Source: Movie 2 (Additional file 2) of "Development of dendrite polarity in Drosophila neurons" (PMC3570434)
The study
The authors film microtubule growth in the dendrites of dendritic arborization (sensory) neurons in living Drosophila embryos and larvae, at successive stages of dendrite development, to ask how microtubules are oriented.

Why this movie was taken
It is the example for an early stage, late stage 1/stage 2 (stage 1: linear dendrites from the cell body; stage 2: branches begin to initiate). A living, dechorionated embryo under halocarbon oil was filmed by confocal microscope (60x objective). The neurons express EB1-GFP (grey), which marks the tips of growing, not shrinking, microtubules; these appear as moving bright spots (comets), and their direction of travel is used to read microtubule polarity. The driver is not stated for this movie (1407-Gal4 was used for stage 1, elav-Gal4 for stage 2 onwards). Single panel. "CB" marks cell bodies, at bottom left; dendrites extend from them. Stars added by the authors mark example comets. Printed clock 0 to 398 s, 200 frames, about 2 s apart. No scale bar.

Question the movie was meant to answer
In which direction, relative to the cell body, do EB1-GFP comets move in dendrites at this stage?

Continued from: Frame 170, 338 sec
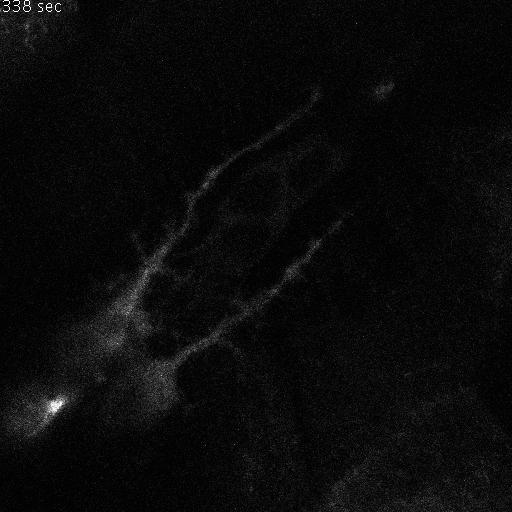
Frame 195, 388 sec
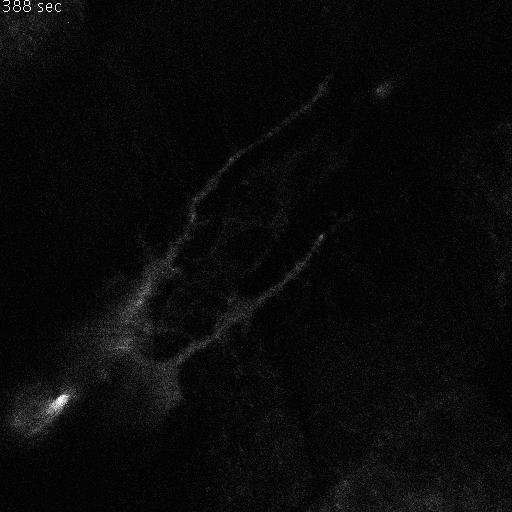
A microtubule growing outward reaches the upper dendrite's tip just before that tip extends. The outward EB1-GFP comet of the previous interval runs along the distal shaft and arrives near the tip by about 356–360 s. The thin tip holds its place until about 364 s, then lies farther out at 372, 380 and 388 s while the distal bright spot off the dendrites and the shaft's bend barely move. It regains only part of the reach it had at 238–256 s. A filopodium pushed by actin could move this fast, and the plus end may have helped or merely coincided; actin is not labelled, and tilt into focus remains possible.

Minus-end-out growth continues too. The bright inward comet passes the bend and nears the proximal shaft by about 360 s, and a second comet starts from the distal shaft at about 340 s and reaches the region beyond the bend by 366 s.

In the lower dendrite, a spot moves outward from about 376 s and stands near the shaft's end at 388 s, so it is probably a plus-end-out tip. Another begins moving inward in the proximal shaft from about 380 s. The shaft broadens midway from 364 s, with a short projection toward the neighbouring cells, fitting an early branch site, though nothing has clearly elongated. The outer-flank process fades.

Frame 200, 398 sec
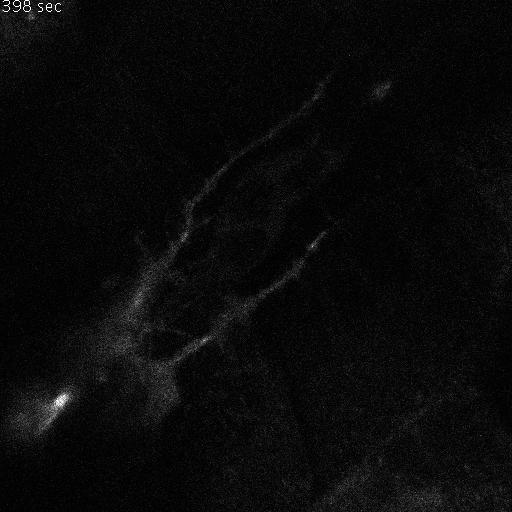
The lower dendrite keeps growing a microtubule toward its cell body. The compact EB1-GFP spot in its proximal shaft, already moving inward from about 380 s, continues steadily from 390 to 398 s while the cell body and the shaft's base scarcely move, so tissue motion explains it poorly. That microtubule is probably minus-end-out, though the spot is unstarred and faint. With the outward comets seen earlier in this dendrite, its array is mixed, like the upper one.

The compact spot that had arrived near this dendrite's end by 388 s holds its place until about 394 s. By 398 s a spot lies closer to the cell body with dendrite visible beyond it, perhaps a second inward comet, but the step is brief. In the upper dendrite two faint spots, one just beyond the bend and one nearer the cell body, also shift inward.

The upper dendrite's thin tip looks shorter at 392 s and returns by 396–398 s without steady advance, which weakens the earlier extension reading and favours focus or a wavering filopodium. Fine processes persist beside its base, and another spans toward the lower dendrite, perhaps filopodial; neither becomes a clear branch.

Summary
Two sensory neurons of a living embryo keep slender dendrites throughout while the microtubules inside grow at their plus ends. EB1 binds growing ends, so each moving EB1-GFP comet reports one microtubule's orientation. Both dendrites carry comets in both directions. In the upper dendrite, comets run toward the cell body (about 16–66, 76–118, 290–360, 340–366 s) and away from it (80–96, 204–224, 320–358 s), and opposite comets meet or pass one another near 95 and 318 s. In the lower dendrite, comets run outward (6–24, starred 78–86, 98–112, 188–226, 376–388 s) and, more faintly, inward (206–240, 380–398 s). A mixed array would probably let motors of either polarity carry cargo into the dendrite, though no cargo is seen.

Body movements, probably muscle contractions, repeatedly stretched and bent the neurons (10–18, 226–230, 280–288 s). They also carried the dendrites out of focus near 130 s and again by 148 s, but the dendrites returned, so they had not retracted. Fine processes persisted beside both shafts, as expected when branching begins, but none became a clear branch, and neither main dendrite clearly lengthened.

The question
EB1-GFP comets move both ways, so microtubules at this stage have mixed polarity within single dendrites. The upper dendrite gives the best evidence: its starred inward comet covers about half the visible shaft in some 40 s, partly against tissue drift, and comets of opposite direction pass in the same shaft, which stretching cannot mimic. The lower dendrite's outward comets are clear and its inward ones fainter. Later work citing this study describes immature fly dendrites as mixed and only gradually becoming minus-end-out [PMC7067398, PMC7394546]. Two neurons, faint comets, twitching and lost focus mean this movie cannot give reliable proportions or show when the mature array arises.

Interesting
1. Several inward comets are first seen close to a dendrite's outer end (upper at about 16 and 290 s). Microtubules may be nucleated there, as proposed for growing worm dendrites and considered for fly ones [PMC13739272]. I am fairly sure of the tracks, much less of nucleation, since ends already present could resume growth. Co-imaging gamma-tubulin or Rab11 at the tip, and checking whether comets start there, would test it.

2. An outward comet reaches the upper dendrite's tip by about 358 s, and the thin tip extends from about 364 s, then wavers. The order is fairly secure, but one case cannot show cause, and tilt could mimic extension. Imaging actin, membrane and EB1 together in three dimensions across many tips would show whether arrivals precede extension more often than chance.

3. The lower dendrite kinks where a side process leaves it, most sharply near 190 s, and relaxes by 224 s. The process may tether the shaft to nearby tissue. I am moderately sure of the kink, much less of tethering, since tilt could contribute. Laser-cutting the process during fast three-dimensional imaging would test it.

